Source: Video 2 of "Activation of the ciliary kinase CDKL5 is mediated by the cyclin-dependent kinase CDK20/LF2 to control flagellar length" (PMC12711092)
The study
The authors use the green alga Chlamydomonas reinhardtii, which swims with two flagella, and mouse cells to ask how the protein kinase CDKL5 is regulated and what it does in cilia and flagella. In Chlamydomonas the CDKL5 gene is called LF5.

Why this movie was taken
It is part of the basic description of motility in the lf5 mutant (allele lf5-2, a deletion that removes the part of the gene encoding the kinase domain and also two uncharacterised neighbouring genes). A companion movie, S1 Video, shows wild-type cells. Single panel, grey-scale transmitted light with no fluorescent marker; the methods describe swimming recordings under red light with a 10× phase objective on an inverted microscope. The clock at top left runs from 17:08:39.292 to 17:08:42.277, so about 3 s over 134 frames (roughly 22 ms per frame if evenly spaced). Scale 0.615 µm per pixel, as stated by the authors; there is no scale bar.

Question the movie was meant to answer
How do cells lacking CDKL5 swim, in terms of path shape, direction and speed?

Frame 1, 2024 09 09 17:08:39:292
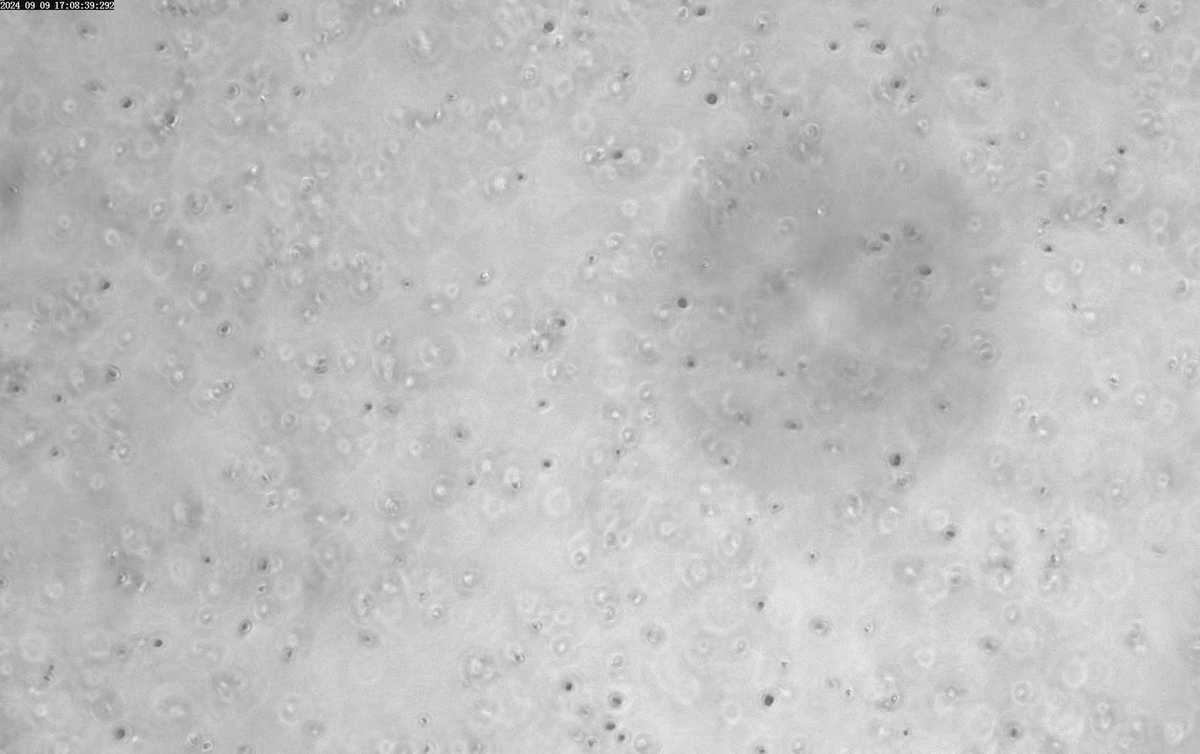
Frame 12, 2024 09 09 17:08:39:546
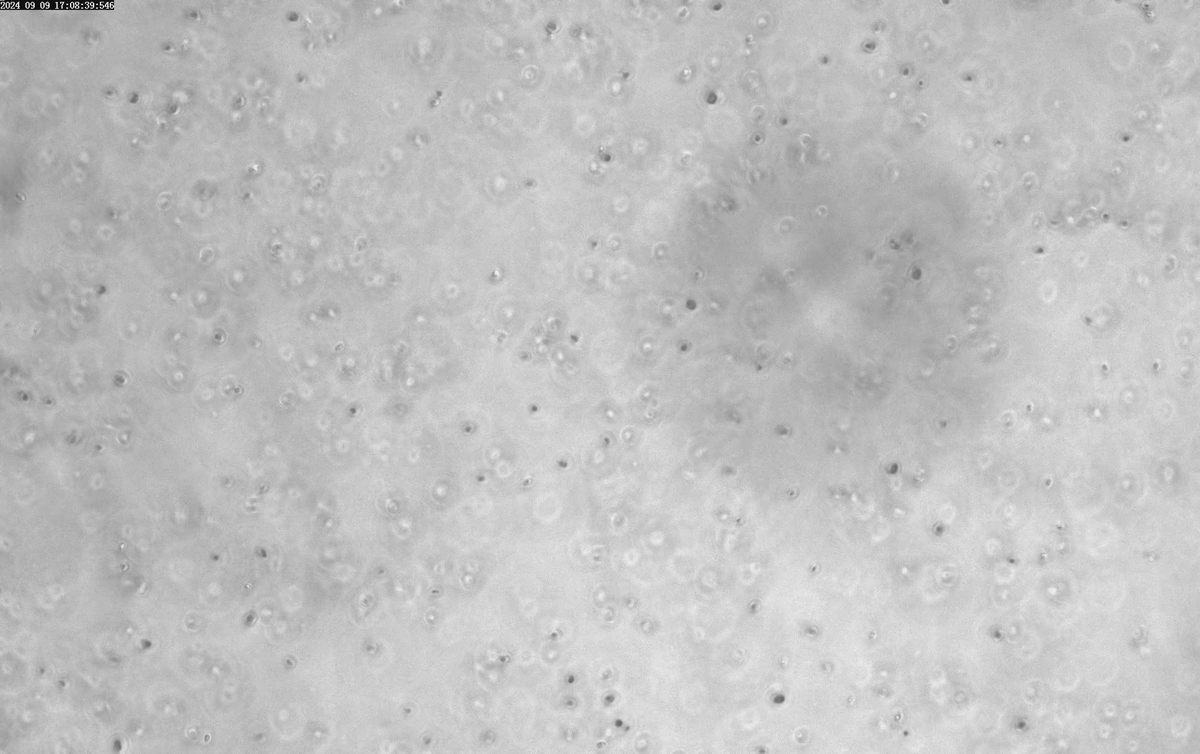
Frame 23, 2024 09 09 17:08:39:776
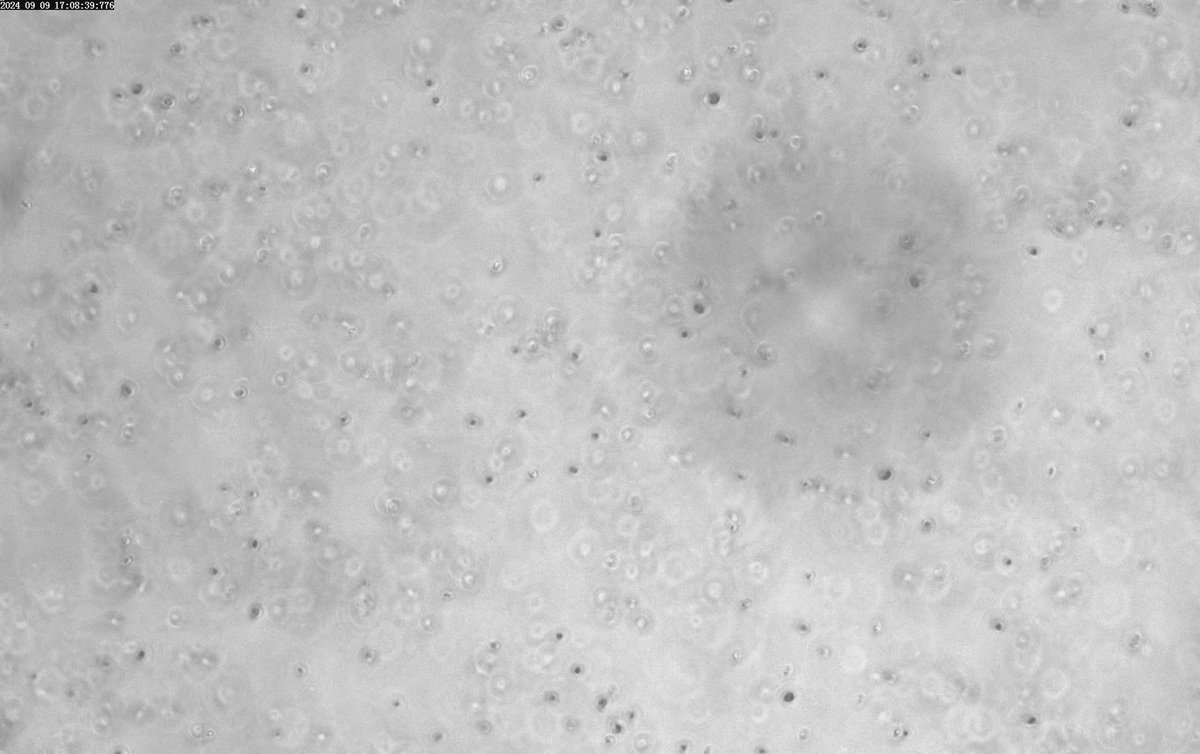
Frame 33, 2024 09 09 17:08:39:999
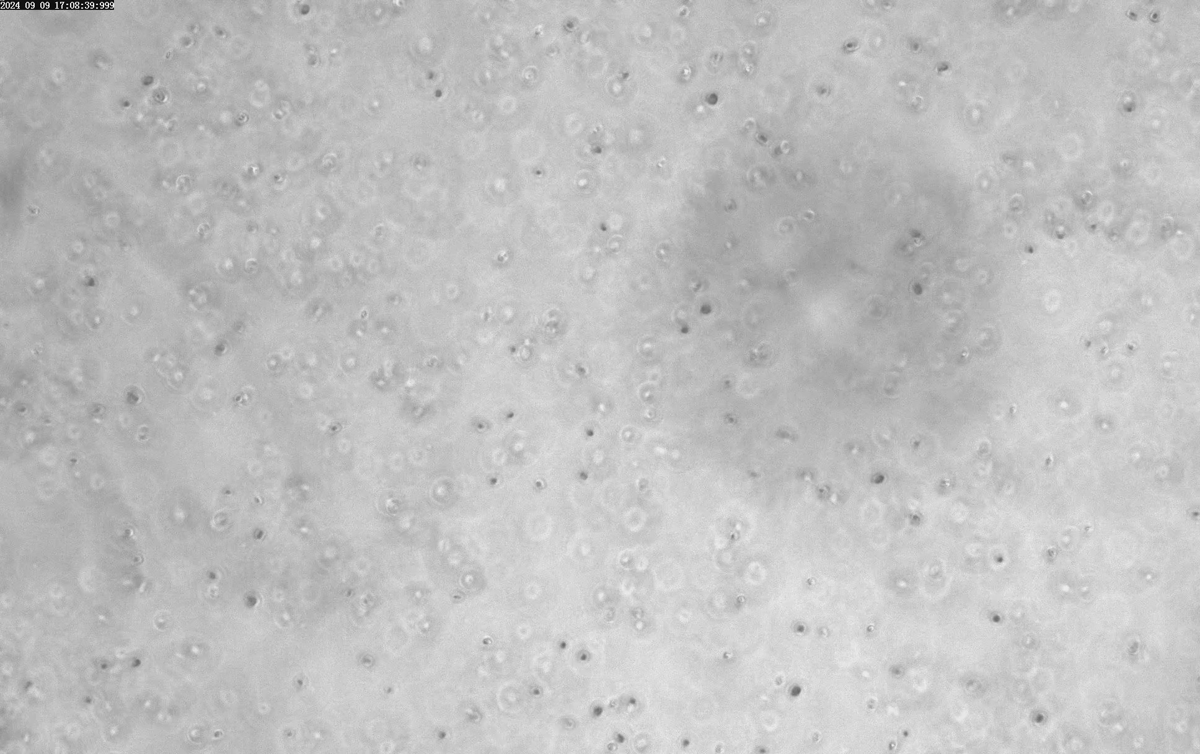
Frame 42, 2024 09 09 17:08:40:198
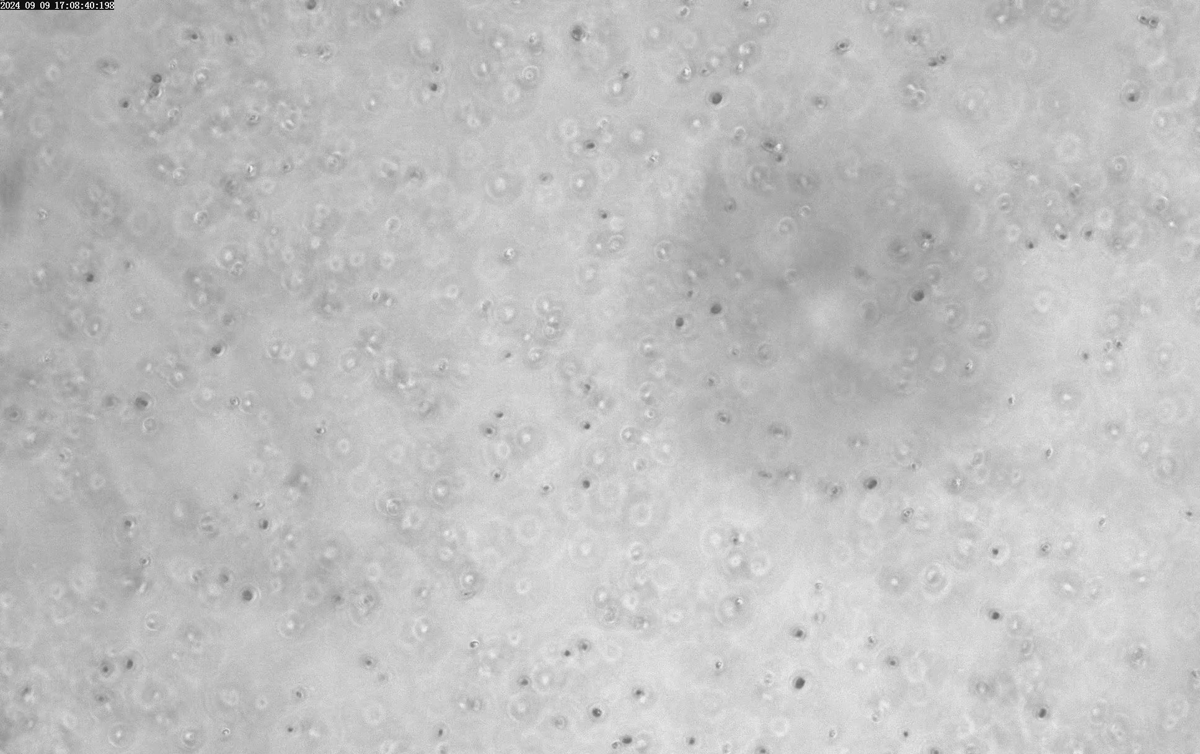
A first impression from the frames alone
Rotation is nearly kept while advance per turn is more than halved. The paths weave with a period of about 0.85 s, against 0.7 s in the companion wild-type movie. Each turn gains only about 30 µm (wild type 73 µm) and path speed is about 41 against 97 µm/s (values from the notes). If the weave is the helix period, turning has slowed by roughly a fifth while speed has fallen by more than half. A uniformly slower version of the same stroke should lower both in proportion, because inertia is negligible at this scale. The mismatch suggests (inference) a changed stroke geometry: more out-of-plane or unequal force per unit of forward thrust, perhaps from overlong flagella. The wild-type pitch slightly exceeds speed times period, so those medians come from imperfectly matched cell sets and the ratio is approximate.

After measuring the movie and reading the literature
Mutant algae corkscrew tightly, perhaps by turning sideways
In one movie of each strain, algae lacking the CDKL5 gene weave about four fifths as often as normal cells but gain less than half the distance per weave, and the path shapes suggest, without proving it, more sideways turning and not extra body roll.

What is untested comes first. Body roll was not seen in any movie, one test for a true 3D helix failed in lf5 (27 cells), there is one swimming movie per strain, and no rescued cells were filmed swimming. The mechanism below is therefore inference.

Chlamydomonas swims along a helix because a slightly nonplanar beat rolls the cell and a small mismatch between the flagella turns it sideways (PMC7617974; PMC7616094). The first reader noticed that lf5 cells weave almost as often as wild type but gain far less ground per weave.

That observation holds. In 80 lf5 and 32 wild-type cells the weave frequency is 1.08 vs 1.38 Hz (ratio 0.79, CI 0.72-0.92), path speed falls to 0.40 and advance per turn to 0.46. Only 49 of 115 lf5 and 12 of 76 wild-type tracks are individually more periodic than their own shuffles, and shuffles peak near 1 Hz; in that strict set (48 and 12 after edge fits are dropped) the ratios are 0.89, 0.50 and 0.53. The mismatch between frequency and speed is present in both.

The interpretation is only partly supported. Weave frequency mixes roll and sideways turning, and in a tight helix it is not roll. Splitting the two gives a helix angle of 45 vs 15 degrees, inferred roll of 0.76 vs 1.29 Hz (ratio 0.59, CI 0.55-0.71) and inferred sideways turning of 4.3 vs 2.3 rad/s (ratio 1.9, CI 1.6-2.5). Published beat frequency falls to about 0.63, in other cells (Fig 2D). So roll seems to drop about as the beat does, sideways turning rises, and advance per beat falls by about 30%. This favours imbalance between flagella over a more out-of-plane beat, and fits the one lf5 cell in S5 and the one wild-type cell in S3.

Against it: the failed phase test; roll per unit path still up 1.24x; no separate genotype effect on frequency once speed is included, and like pitch at matched speed (19 lf5, 6 wild type); and irregular turning from asynchronous beats could mimic sideways turning, a floor I did not measure. Two other genes are deleted in lf5-2.

The paper reports tight helices and slow swimming in words and Fig 2B-C; I found no pitch, roll or helix angle there. What is new is modest: numbers for lf5-2 and a testable split. Filming the eyespot in swimming lf5 and rescued cells would decide it.

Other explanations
1. First reader's version, more out-of-plane force with roll nearly kept. For: weave frequency falls only 11-21%; inferred roll per path length is up 1.24x. Against: inferred roll falls about as much as published beat frequency. Not excluded, since roll was not seen. 0.2.
2. A weak dependence of turning on speed shared by both strains. For: frequency scales as speed^0.24 (0.10-0.36) with genotype effect 0.03 (-0.07 to 0.15); at 50-85 um/s pitch is 50 vs 48 um (19 lf5, 6 wild type). Against: tilt and noise flatten such slopes, and overlap is small. 0.15.
3. Irregular turning from asynchronous beats, read as a helix by the fit. For: 66 of 115 lf5 tracks are no more periodic than their shuffles, the phase test failed, and the authors ascribe frequent turning to lost synchrony. Against: 49 of 115 are more periodic than their shuffles. 0.15 as the main cause; probably contributes.
4. Projection or cell selection producing the whole effect. Against: it survives strict, loose, contrast-cut and tilt-corrected sets. 0.05.
Across all of these, the two neighbouring genes deleted in lf5-2 could be the cause instead of CDKL5; this cannot be tested here.

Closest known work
Nearest: PMC12711092 (source, opened): same strain, tight helices and slow swimming in words and Fig 2B-C. Left as new: numbers for weave frequency and advance per turn, and the inferred split.
PMC7617974 Cortese & Wan (opened): wild-type roll of 1-2 Hz from nonplanar beating, helix from unequal drive, less regular helices at higher asymmetry. Same mechanism; no length mutant in the text read.
PMC7616094 (passages opened): the helix equations and wild-type estimates used here; no lf5 in those passages.
PMC7616080 ptx1 (passages opened): altered synchrony in another mutant; no helix pitch in the passages read.
PMC12709253 (passages opened): isolated axonemes including lf4; beat frequency independent of length; no whole-cell swimming in the passages read.
Tam et al. 2013 (first LF5 paper) was not found openly, so it is unread; the source quotes it as "move erratically and slowly".

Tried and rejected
Phase test for a 3D helix: against the reading in lf5 (27 cells, cos2phi +0.22 +/- 0.12); wild type only 4 cells.
Brightness at a cell's own weave frequency: above other cells' in lf5 (p=0.0007), not in wild type (p=0.19).
Brightness-position frequency agreement as proof of roll: rejected, both fits drift to about 1 Hz.
Low-order axis fits on all wild-type tracks: frequency runs from 0.65 Hz (degree 2) to 1.45 (degree 6), so unselected wild-type values depend on the fit; the strict 12 stay at 1.1-1.22.
Within-strain frequency-speed slopes as physics: rejected as tilt-confounded.
0.615 um per decoded pixel: gives 27 and 62 um/s, inconsistent with Fig 2C.
Not run: shuffle floor for w1; eyespot roll (no clear eyespot at this resolution).

